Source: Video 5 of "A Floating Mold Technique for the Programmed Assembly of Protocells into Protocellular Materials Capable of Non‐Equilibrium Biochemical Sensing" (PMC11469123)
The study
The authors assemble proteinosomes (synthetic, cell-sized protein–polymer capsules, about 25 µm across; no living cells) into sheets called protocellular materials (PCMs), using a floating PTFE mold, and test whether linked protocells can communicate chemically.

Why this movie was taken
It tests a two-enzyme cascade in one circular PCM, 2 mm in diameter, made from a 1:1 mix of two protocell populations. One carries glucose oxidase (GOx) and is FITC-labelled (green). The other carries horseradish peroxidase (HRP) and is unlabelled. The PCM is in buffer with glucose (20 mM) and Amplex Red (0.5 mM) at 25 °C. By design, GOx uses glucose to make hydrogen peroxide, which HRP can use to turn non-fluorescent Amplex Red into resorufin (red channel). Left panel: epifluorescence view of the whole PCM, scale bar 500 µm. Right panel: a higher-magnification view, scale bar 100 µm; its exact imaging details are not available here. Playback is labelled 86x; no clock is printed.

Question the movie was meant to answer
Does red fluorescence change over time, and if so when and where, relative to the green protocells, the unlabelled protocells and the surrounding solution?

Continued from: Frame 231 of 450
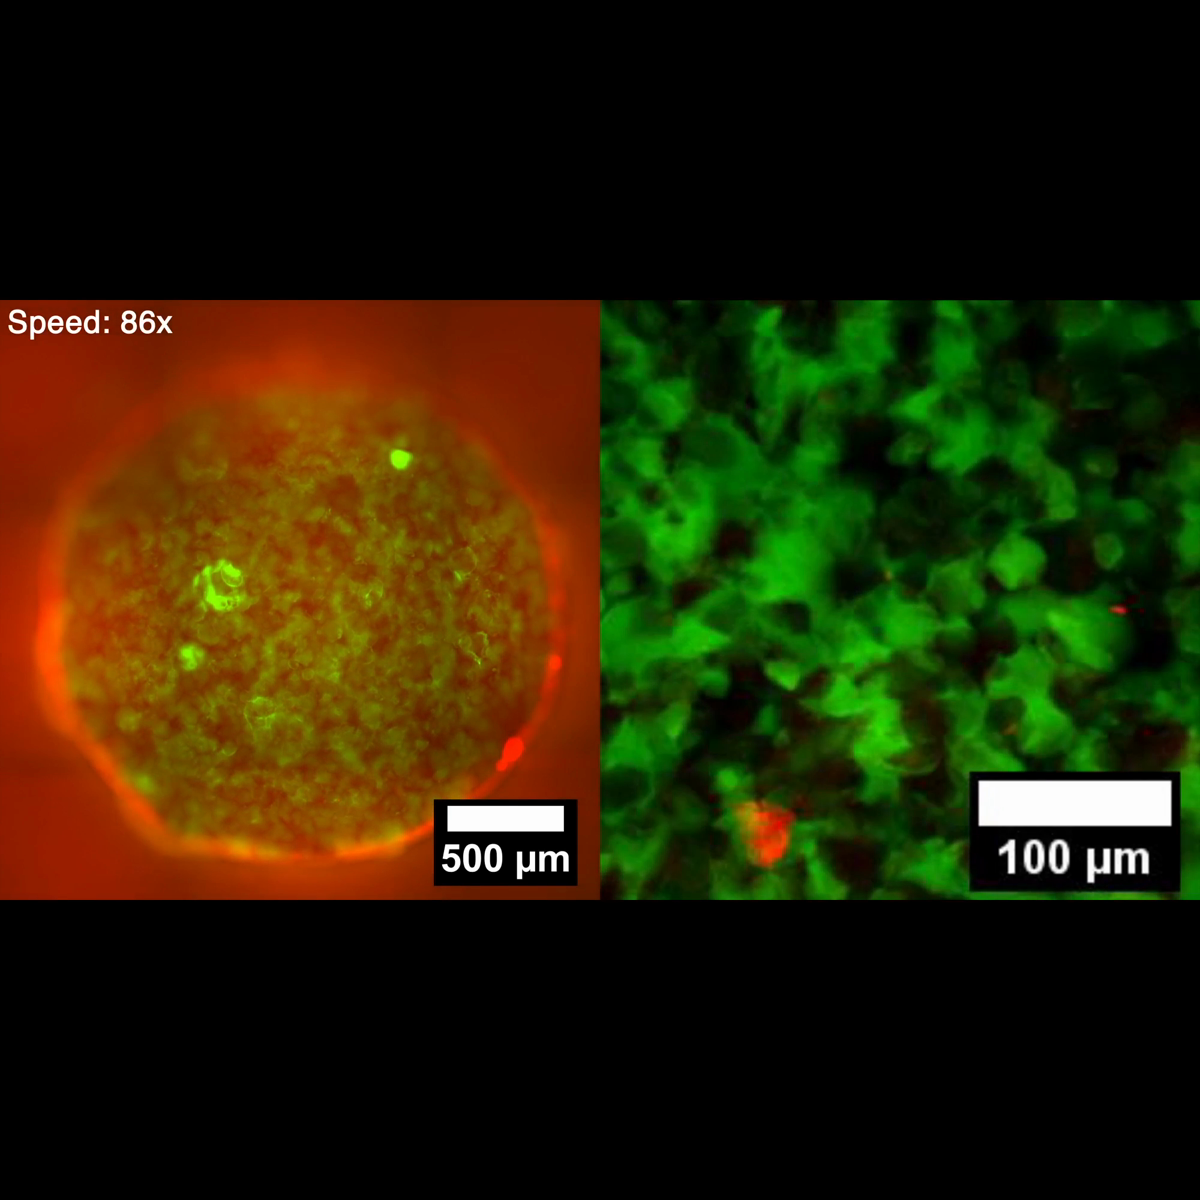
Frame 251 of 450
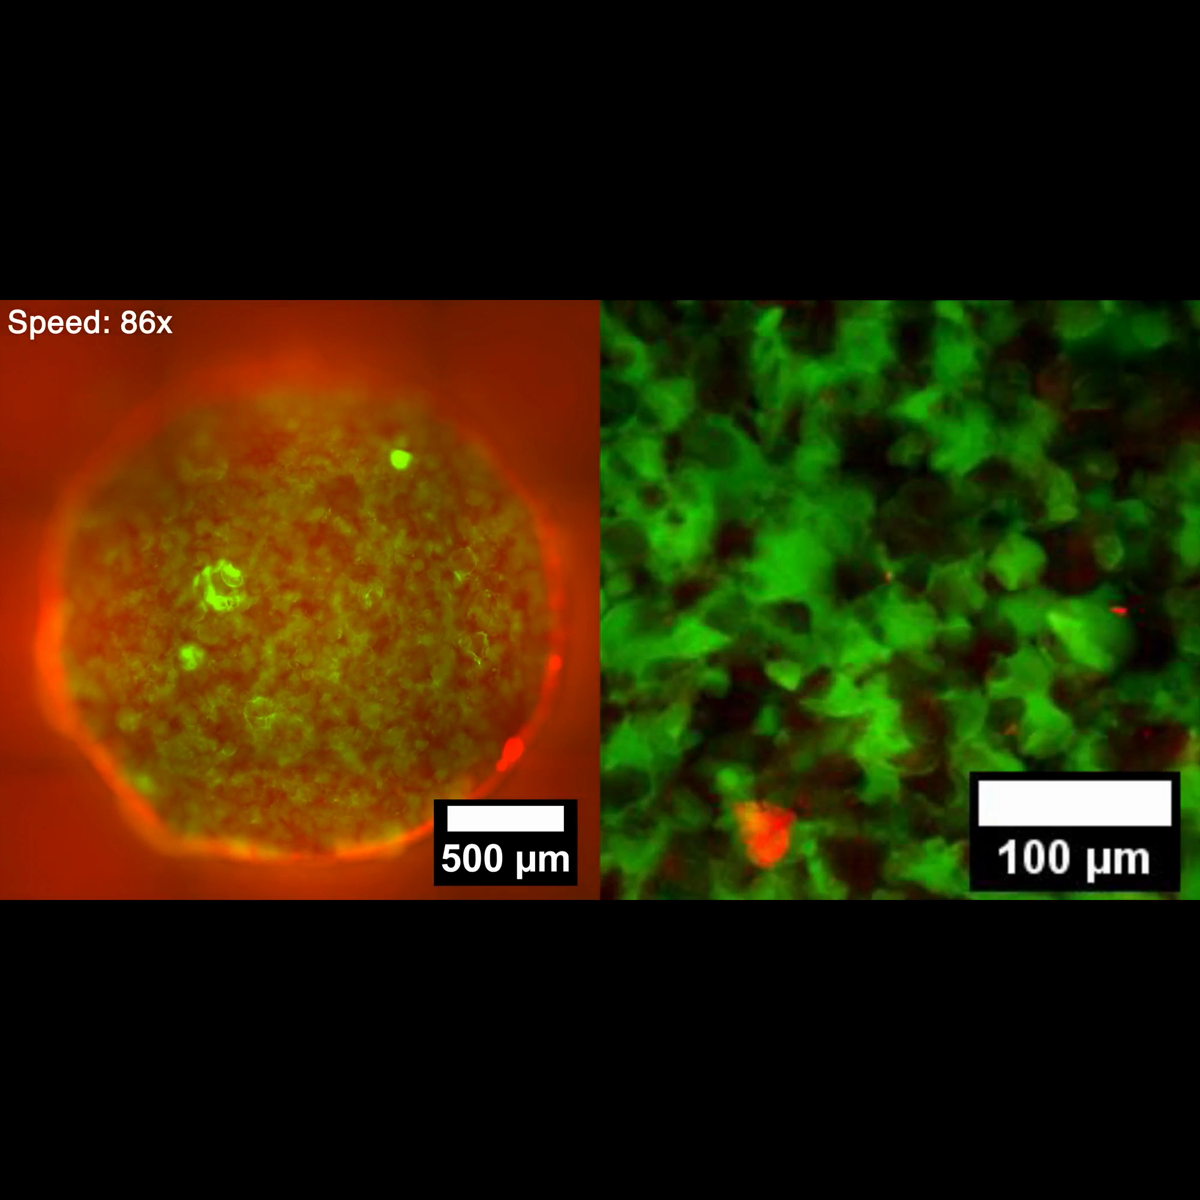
The material keeps adding resorufin throughout the magnified region. Gaps between GOx protocells visibly strengthen together, with no front crossing the field, and the GOx protocells gain by nearly the same amount beneath their FITC. Production is therefore not confined, as far as this view can show, to unlabelled protocells: either HRP protocells release dye that GOx protocells take up, or out-of-focus dye blankets both. GOx protocells hold their places and FITC changes little, so focus drift explains these gains poorly.

Some gaps still look much dimmer than others. Freely mixing dye should even out such differences within seconds, so the patchiness may reflect resorufin held on protein or membrane in particular HRP protocells. The dim gaps may be buffer-filled, shaded by structures above them, or poor in active HRP.

The bright protocell-sized patch becomes more solid but hardly widens, consistent with more bound dye, though saturation now conceals part of its true rate. The whole disc, rim and solution go on gaining in parallel.

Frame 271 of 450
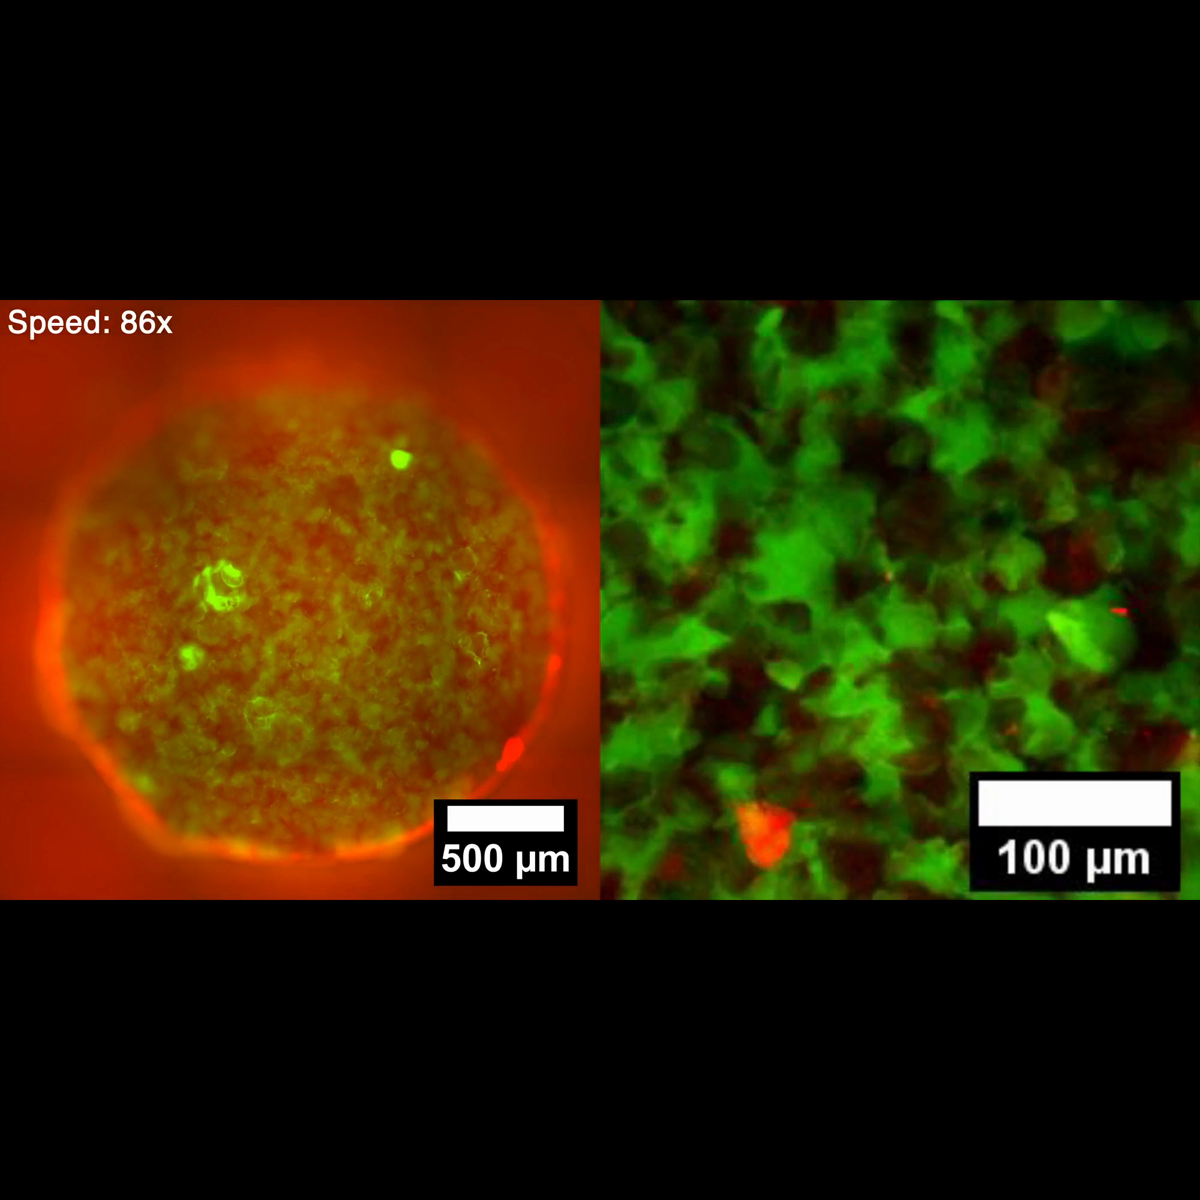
Resorufin is still accumulating across the magnified region at a steady rate. Signal deepens in gaps between GOx protocells, where a few areas now read as rounded bodies of about one protocell, which supports dye in or on unlabelled protocells over dye in irregular fluid spaces. GOx protocells gain about equally, so dye is not restricted to these bodies. No front links them.

The slow pace is informative. Peroxide and free dye should settle into local balance within seconds to tens of seconds across a few protocells, so a rise lasting minutes suggests product building up in the whole surrounding buffer, with gradual dye binding at the brightest sites. The parallel gain in the whole disc's interior, rim and solution fits that.

The clearest local gain, near the large rounded GOx protocell, needs some caution: small FITC-labelled neighbours there fade and that protocell's edge changes, so depth is beginning to shift again and may contribute. Gains elsewhere, where FITC is steadier, are more trustworthy. The bright patch changes less, as expected where saturation or a filled binding capacity limits it.

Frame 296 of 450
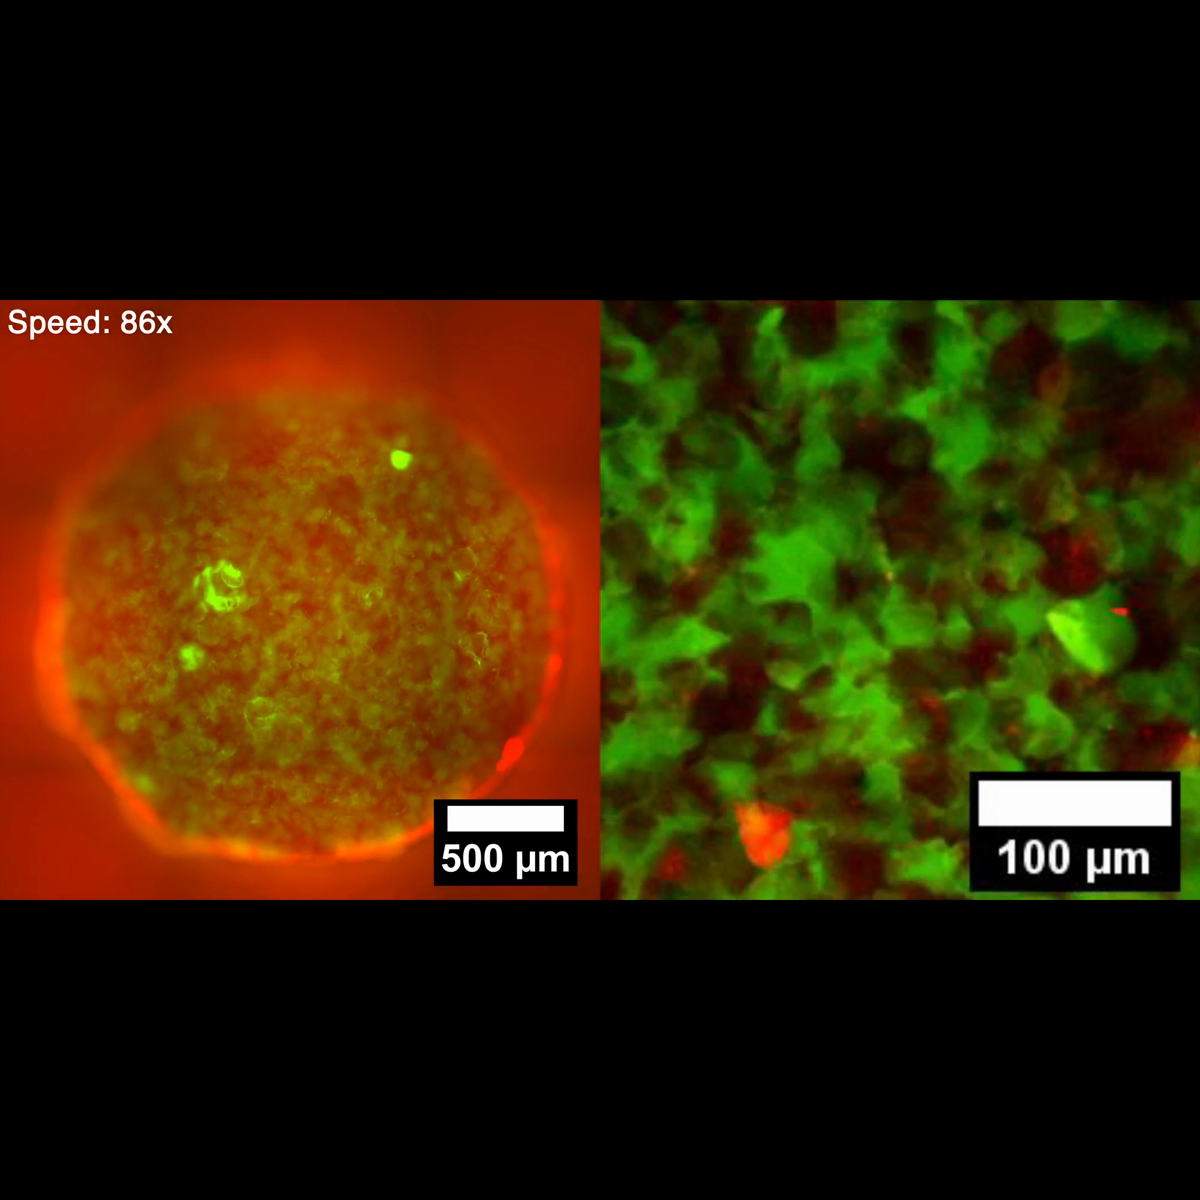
The cascade is probably still turning peroxide into resorufin. Several unlabelled, rounded, protocell-sized bodies strengthen, most clearly the one near the large GOx protocell and a smaller one beside the bright patch. The first gains faster than the field around it while many GOx neighbours largely hold their shape, although a few FITC edges soften or sharpen as depth shifts.

These bodies are peaks on a broad rise. GOx protocells and gaps gain nearly the same amount, and relative contrast between neighbours shrinks as dye fills in everywhere: gaps that were nearly dark are now dim. Because peroxide should even out between neighbours within seconds, the remaining differences may reflect HRP loading, dye retention or depth more than distance from a GOx protocell.

The continued rise also suggests that neither oxygen nor Amplex Red has run out, and that further oxidation of resorufin by peroxidase, known from other assays (PMC7954804), does not yet dominate. The whole disc, rim and solution keep gaining too, more slowly in the interior than at the start. The bright patch is partly saturated and changes little.

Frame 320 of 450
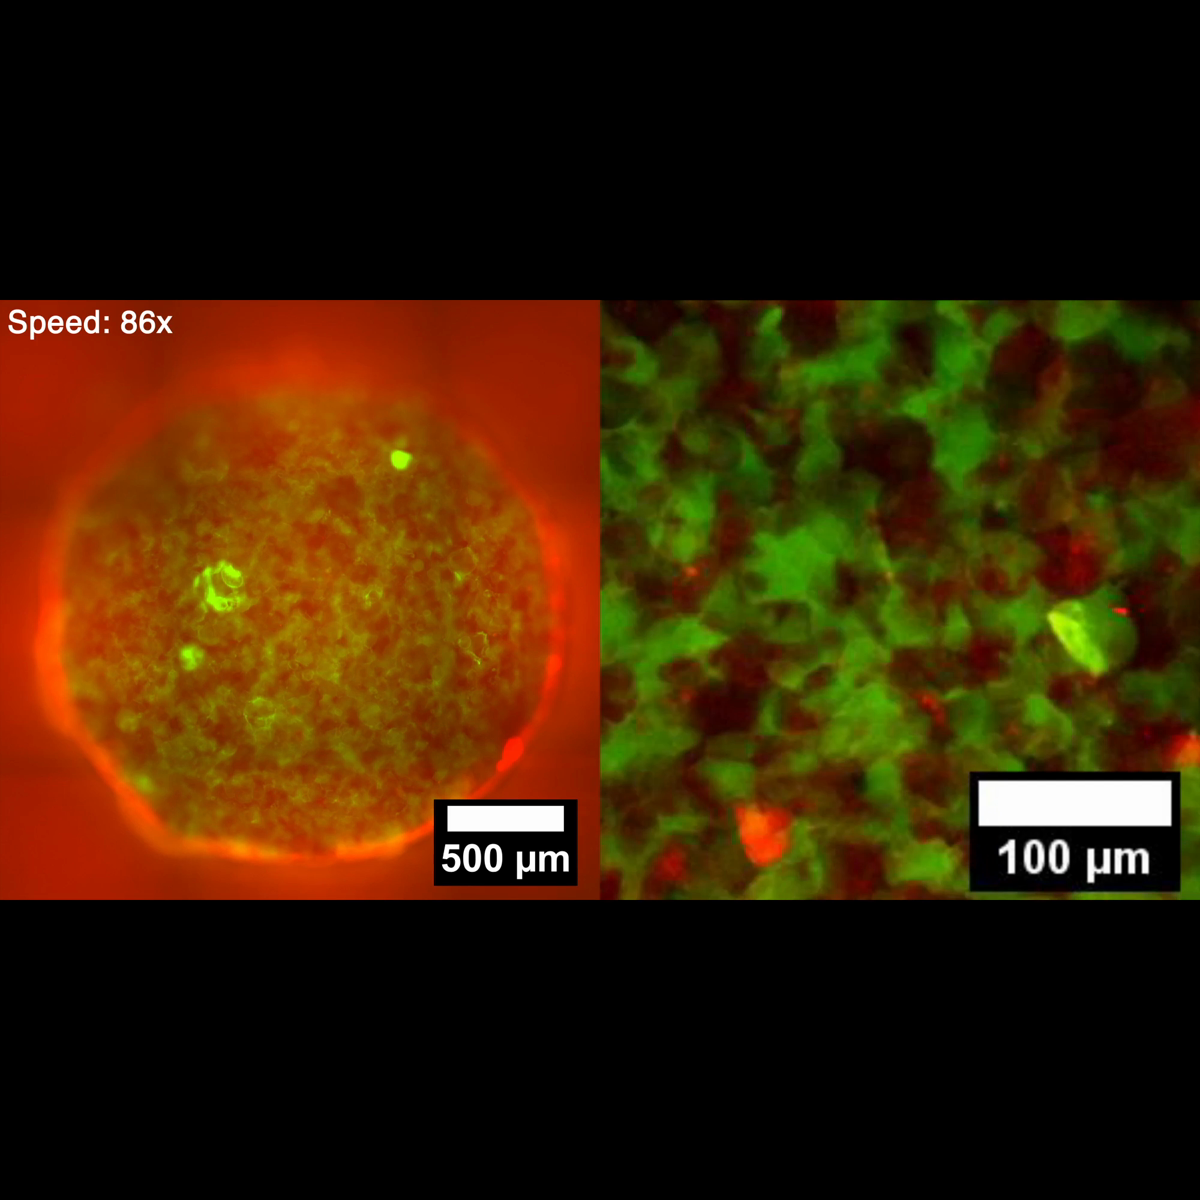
The material still gains resorufin throughout the magnified region: signal strengthens in many unlabelled gaps, including several beside the star-shaped GOx cluster, and by about the same amount over GOx protocells, without a front.

FITC falls by about 13% across the magnified GOx protocells, all in one step between two recorded views midway through the interval. That is not the dimming expected from chemistry. Gluconic acid, bleaching or absorption of FITC emission by growing resorufin should each act gradually, and focus drift should dim some protocells and brighten others. Instead nearly all of them drop in the same proportion and keep their pattern, while the whole disc keeps its FITC, so a change in illumination, detection or display of that view is most likely. GOx protocells consequently look more mixed with the resorufin channel, which partly reveals dye already present.

Depth also shifts a little, with altered outlines in several GOx protocells and sharper small resorufin-rich specks. The bright patch holds nearly steady. The solution around the disc keeps gaining resorufin signal, especially along one side, and the interior gains slightly.

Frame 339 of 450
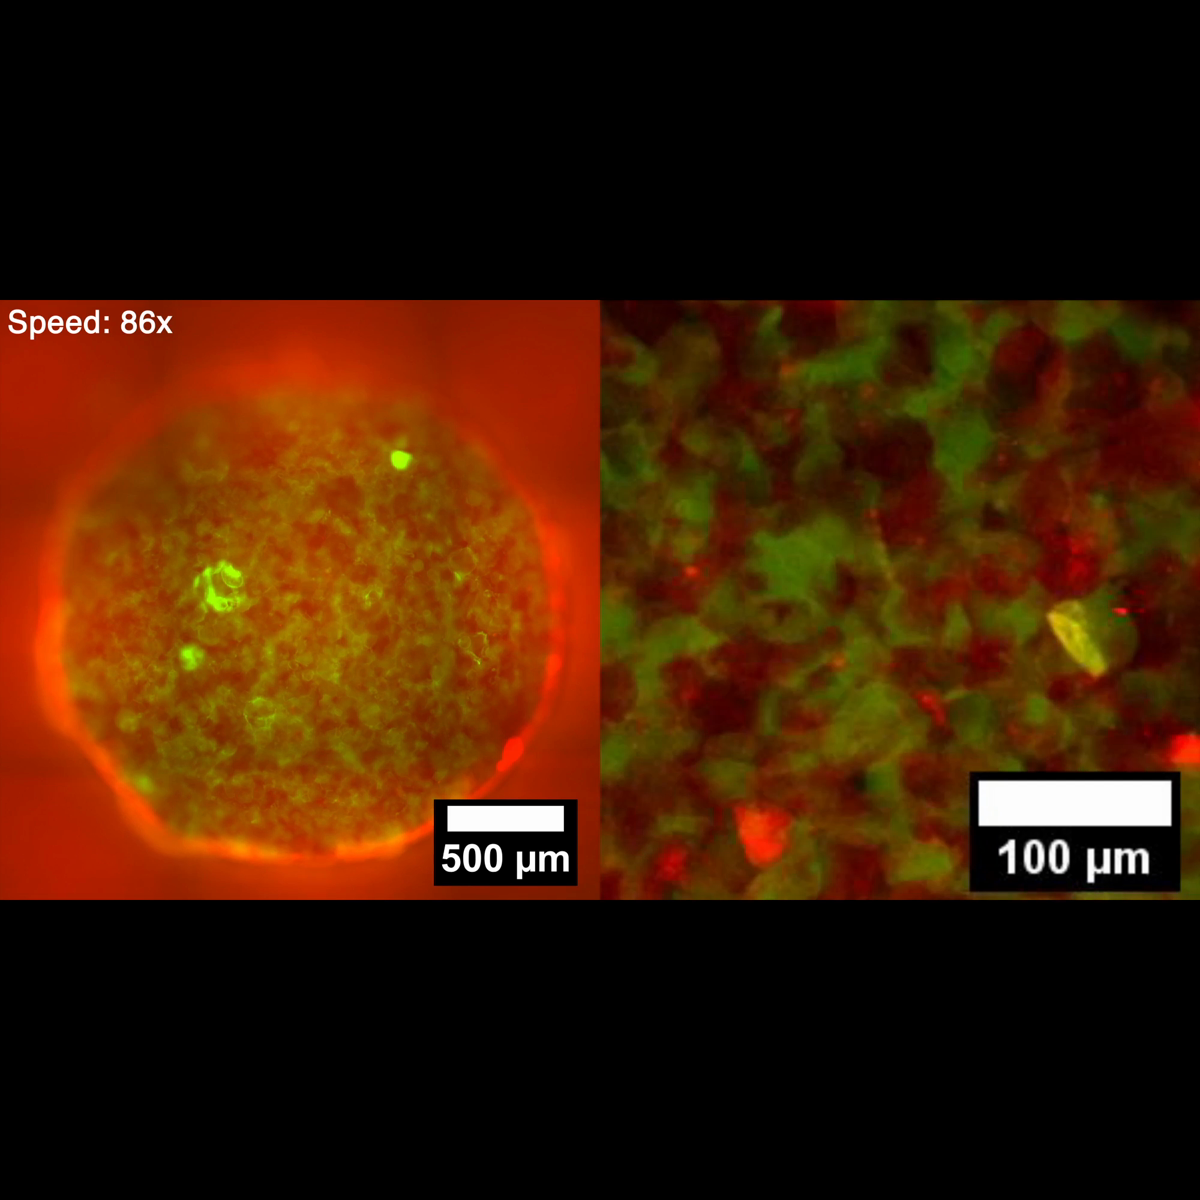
The material keeps gaining resorufin: the grainy body near the large GOx protocell and several dim, rounded unlabelled neighbours strengthen, and the GOx protocells gain almost as much. One large rounded body stays darker than its neighbours, so output, dye retention or depth still differs between protocells.

The most striking change is not chemical. FITC falls by about 30% across all GOx protocells in the magnified region, in one step between consecutive recorded views (about half a minute apart if playback is 25–30 frames per second), then nearly holds. Outlines and positions persist, and the whole disc keeps its FITC. Acidification or resorufin absorption should not act so suddenly and then stop, so a change in illumination, detection or display is most likely, like the smaller step just before.

With FITC weaker, resorufin-channel signal becomes plainer in many GOx protocells and the folded GOx-labelled structure. Dye may be entering them or binding their protein, though overlap in depth or FITC bleed-through could contribute. Much of this unmasking is not new synthesis. The whole disc continues a slow gain, strongest in the solution beside one margin.

